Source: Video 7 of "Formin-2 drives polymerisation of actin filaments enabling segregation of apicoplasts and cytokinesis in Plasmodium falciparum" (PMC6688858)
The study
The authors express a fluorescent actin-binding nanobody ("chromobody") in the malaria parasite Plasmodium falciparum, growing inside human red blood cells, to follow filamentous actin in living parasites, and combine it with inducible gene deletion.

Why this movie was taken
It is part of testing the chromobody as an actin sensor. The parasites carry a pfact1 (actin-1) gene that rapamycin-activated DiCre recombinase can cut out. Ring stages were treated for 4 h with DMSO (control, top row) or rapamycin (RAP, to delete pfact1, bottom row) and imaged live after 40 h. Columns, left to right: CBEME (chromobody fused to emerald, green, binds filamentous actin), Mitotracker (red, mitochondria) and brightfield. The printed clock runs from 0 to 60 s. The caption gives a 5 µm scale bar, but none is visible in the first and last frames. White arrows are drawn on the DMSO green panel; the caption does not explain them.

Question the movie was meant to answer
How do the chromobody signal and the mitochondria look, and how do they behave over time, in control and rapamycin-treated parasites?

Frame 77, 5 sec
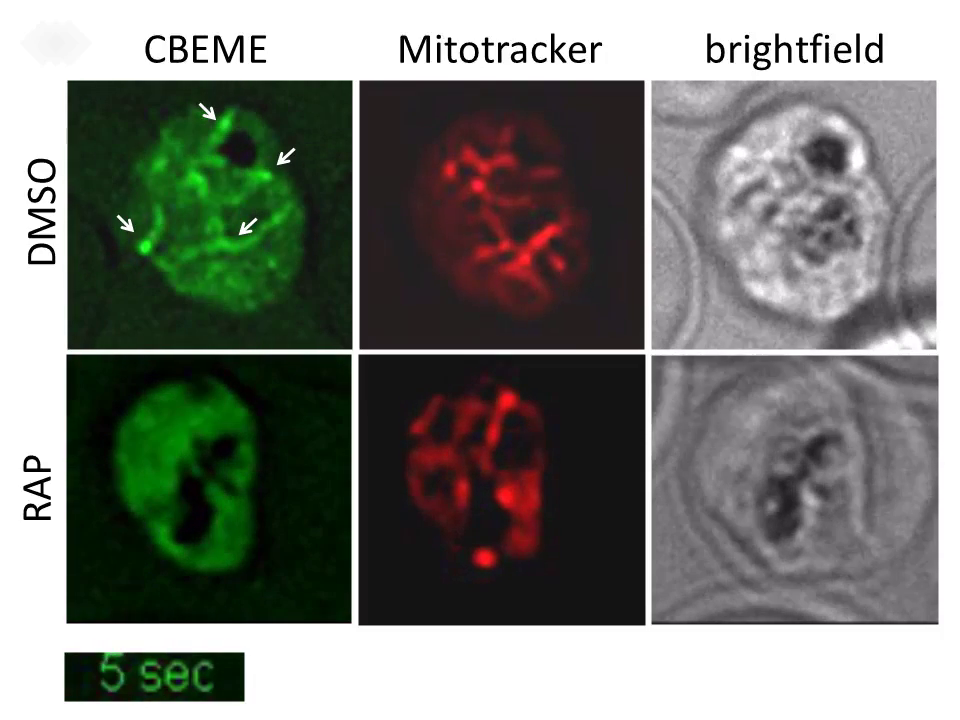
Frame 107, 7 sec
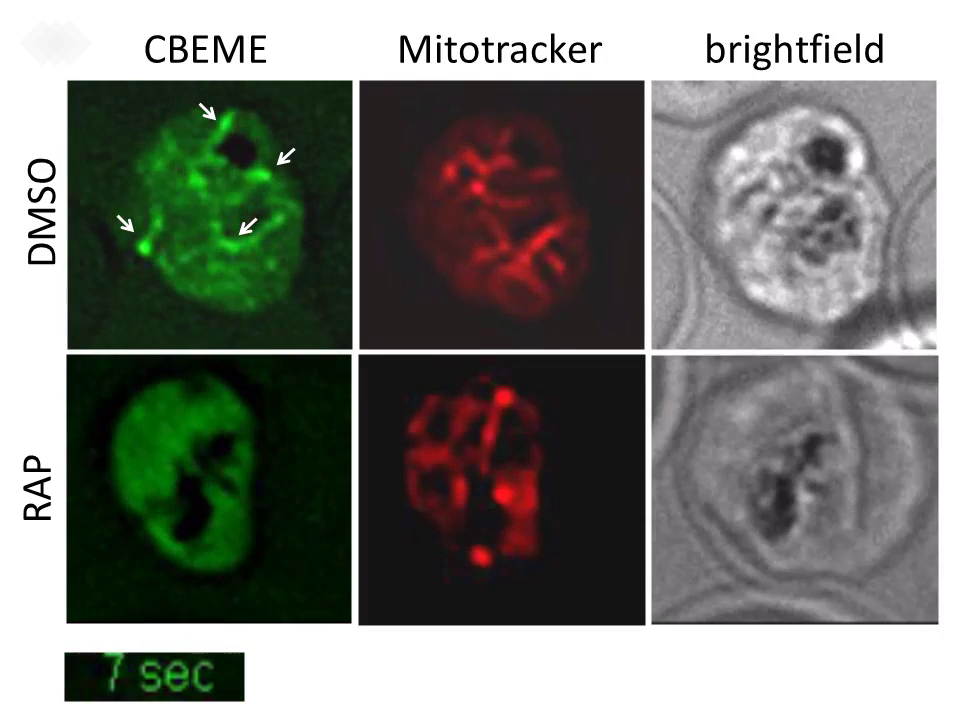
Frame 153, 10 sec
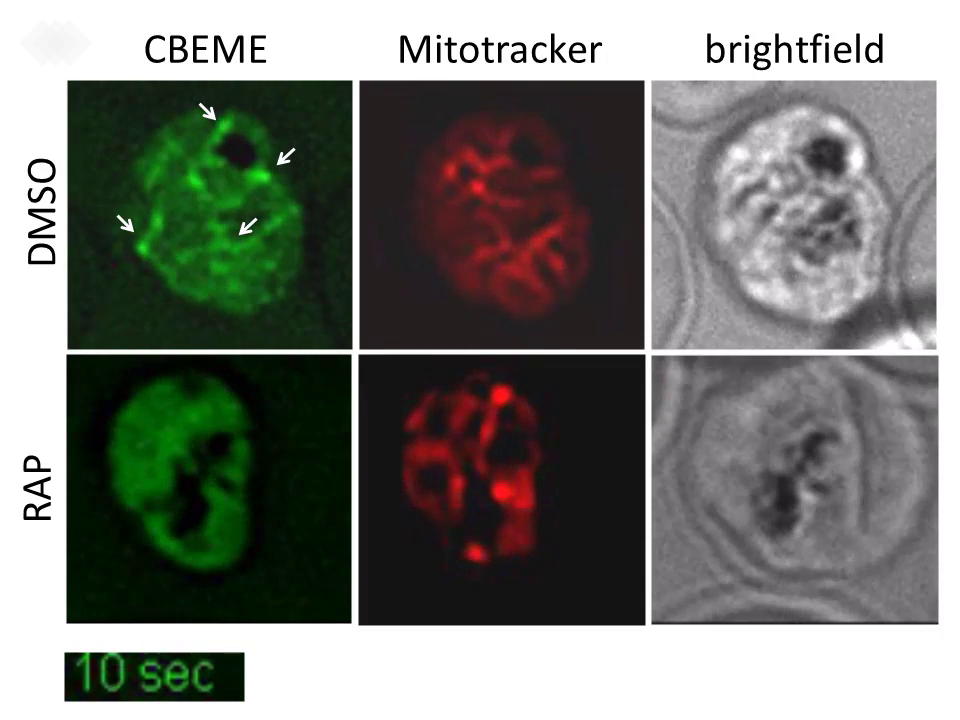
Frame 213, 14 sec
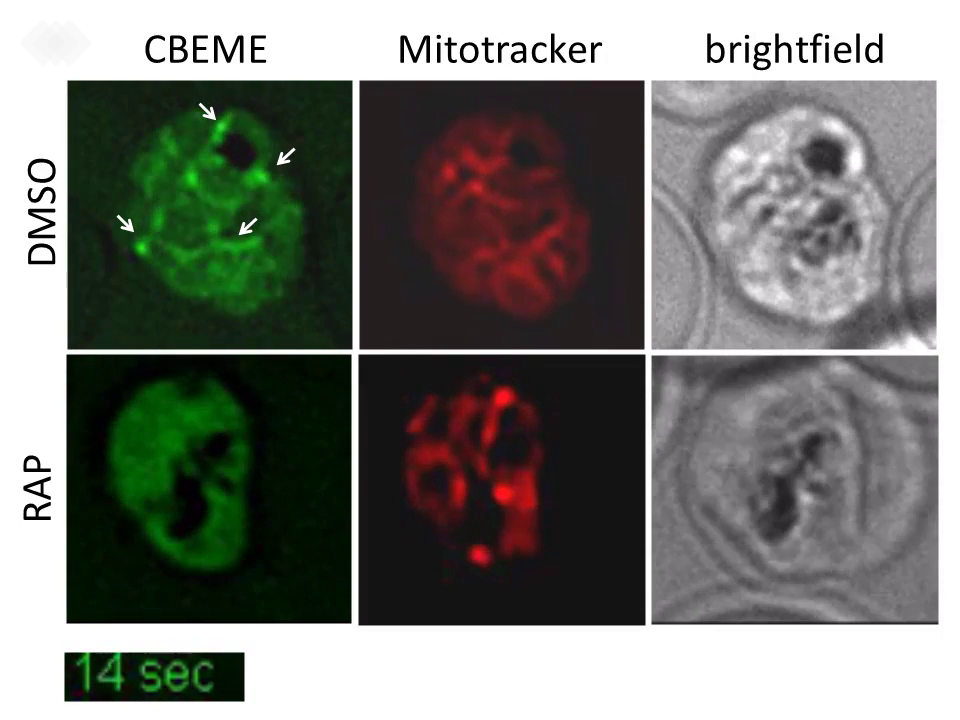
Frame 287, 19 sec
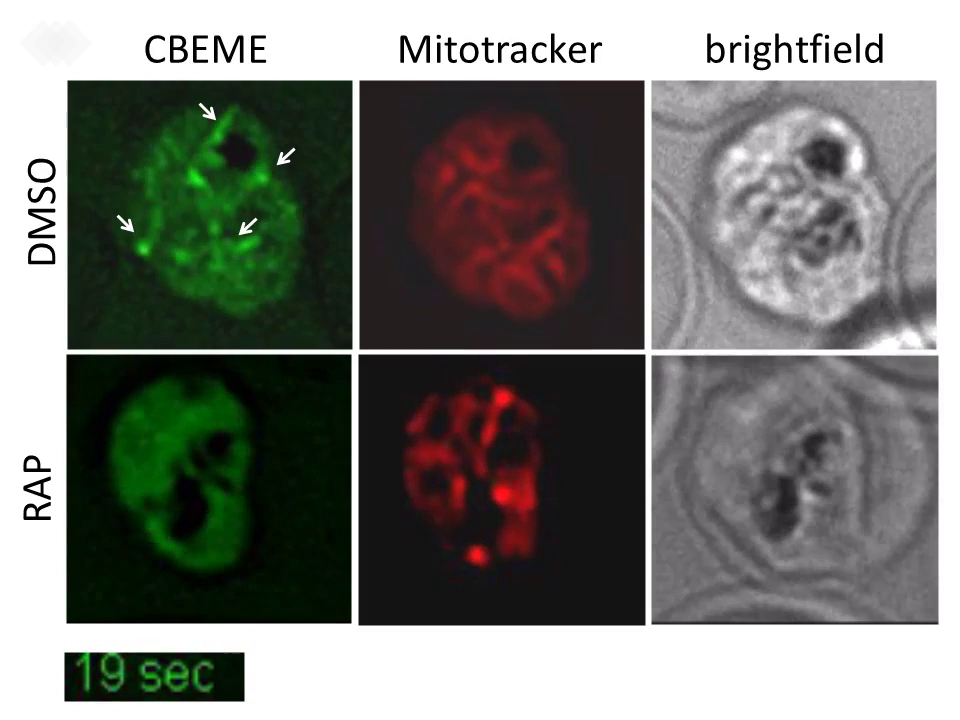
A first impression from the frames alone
Control mitochondrion abruptly releases Mitotracker into the cytoplasm and then stops, while the treated mitochondrion keeps its dye. Seen: from about 5 s to 16-19 s the sharp control tubules lose nearly half their peak signal while the cytoplasmic haze rises about 60% and the cell total stays almost level (my earlier estimates). The branch layout survives and brightfield stays sharp. Over the same minute the treated loops stay sharp on a dark background. A shared shape (delay, release, plateau) is unlike steady bleaching. Known: this dye accumulates according to membrane potential, and illumination can depolarise mitochondria in mammalian cells. Inference: acute light-induced depolarisation in the control. The difference between conditions could come from dye load, illumination, parasite stage or display scaling (the control panel background is visibly lighter), and only speculatively from actin loss. Either way, later control mitochondrial behaviour may not be normal.

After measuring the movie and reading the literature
Control parasite's mitochondrion spills its dye mid-movie
In the one control malaria parasite filmed, the mitochondrion spills much of its dye into the surrounding cell within about 18 seconds, one end a few seconds before the other, while the one actin-deleted parasite only fades slowly; imaging damage is the likeliest cause but was not tested.

First, what cannot be tested: there is one control and one treated cell, one focal plane, no light-dose series, uncoupler or second dye, and no other Mitotracker movie. Cause and mechanism are therefore inferred.

What is seen: the malaria parasite's mitochondrion holds Mitotracker largely through its membrane voltage (PMC10917768). In 1 of 1 control cell, after about 4 s of near stability, the tubules dim to 62% of their start by 18 s and then change slowly. Meanwhile the cytoplasm brightens by 50%, and total fluorescence rises 12% instead of falling. Dye has moved more than it has been destroyed. It stays in the parasite; the surroundings and food vacuole do not brighten. Brightfield and actin images stay sharp in both halves of the cell, and blurring the early image cannot reproduce the late one. Against this, tubules broaden by 20% and the haze is patterned, so a small red-only focus change may contribute.

In 1 of 1 treated cell there is no such release: tubules lose about a quarter over the minute while cytoplasm and total fall too. Display floors differ, so levels cannot be compared, but clipping does not hide a release.

The first reading needs one correction. Release is staggered: 6 of 6 lower segments reach half-loss at 6.9-9.2 s, before 4 of 4 upper ones at 10.0-13.9 s, and haze follows the same order. Near-saturated pixels do not cause this.

The best explanation is loss of membrane potential, probably from dye-sensitised photodamage. This dye family plus laser light does that in human cells (PMC6009383), and laser flashes start travelling depolarisation in heart cells (PMC2813265). Similar green bleaching in both cells suggests comparable blue exposure; red exposure, dye load and stage are unknown. No claim about actin follows. An apparent slowing of actin after release largely disappeared when the drawn arrows were masked.

The paper does not mention the change in the passages read. Supplement 1C shows a still of these cells with sharp tubules, matching the start of the movie. Its conclusion about branch layout is unharmed. Fig. 2F and supplement 2 plot time-averaged actin in what look like the same cells, without the red signal. Late control frames should not be used as normal mitochondrial behaviour.

Left as new: one Plasmodium example of a known dye and light effect, and its staggered order, which could mean a spreading collapse or electrically separate branches. Neither is shown.

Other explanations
1) Bleaching alone: total would fall; it rises 12% and haze gains 50%. About 2%. 2) Red-channel focus change: brightfield and green sharpness hold in top and bottom halves, the vacuole stays dark and blur-only fits fail. For it: tubules broaden 20%; upper and lower halves change at different times, as a tilt might do; small image drift coincides with part of the drop. After the plateau, tubule signal correlates with drift (r 0.55), but only with residuals of 0.9 grey levels against a drop of ~55, and tubules do not recover when drift is near zero. About 9%. 3) Display scaling: constant background (32) and spatial stagger exclude it for the time course. Panels are scaled differently (backgrounds 32 and 19), so levels cannot be compared between cells; clipping in RAP is small (<1% of cell pixels at the floor). 4) Photochemical freeing of dye without a prior potential drop: about 12%, would look the same. 5) Spontaneous depolarisation or a dying cell, unrelated to light: about 12%. 6) Actin loss protects: about 5%; n = 1 versus 1, confounded by dye load, stage and red exposure. Similar green bleaching argues only against a grossly different blue dose. (Rivals 4-6 overlap with the main estimate.)

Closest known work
Nearest: PMC6009383 (opened; only the abstract is available): CMXRos plus laser irradiation makes human-cell mitochondria lose potential. Same: dye family if Mitotracker Red was used (not stated), light, rapid loss. Differs: deliberate laser dose, mammalian cells. PMC2813265 (opened, keyword passages): laser-flash-triggered depolarisation waves across heart-cell mitochondria, attributed to spreading superoxide. Same: delayed, spatially progressing loss. Differs: many separate organelles. PMC11083894 (opened, passages): repeated imaging of CMXRos/TMRM/JC-1; CMXRos background, phototoxicity and bleaching discussed. PMC10917768 (opened, passages): accumulation depends on potential and is not strictly mitochondrial. PMC11708027 and PMC8406264 (opened, passages): Plasmodium mitochondrion branched and dividing only late in schizogony; no dye release in those passages. PMC9146742 (not opened, search abstract): TMRM photon stress. My searches found no report of such a release in Plasmodium. Left as new: one Plasmodium example and its staggered order.

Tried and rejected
Checks printed nothing and a check crashed on a mask-size mismatch; redone as checks. Dips in the RAP trace were cell drift, removed by registration. Apparent actin slowing after release (green lag-3 correlation 0.90 to 0.956) largely vanished when static arrows were masked (0.875 to 0.885). Blur-only model rejected, though tubules do broaden 20%. Simultaneous release rejected. Starting brightness does not predict timing (Spearman 0.05). One haze tile gave a bad fit (2.1 s versus half-time 9.6 s); half-times were used. Upper haze rises about 1 s before upper tubules fall, so some upper haze may come from elsewhere. Late haze does not follow the green pattern (r 0.24), so green bleed-through is not the source.

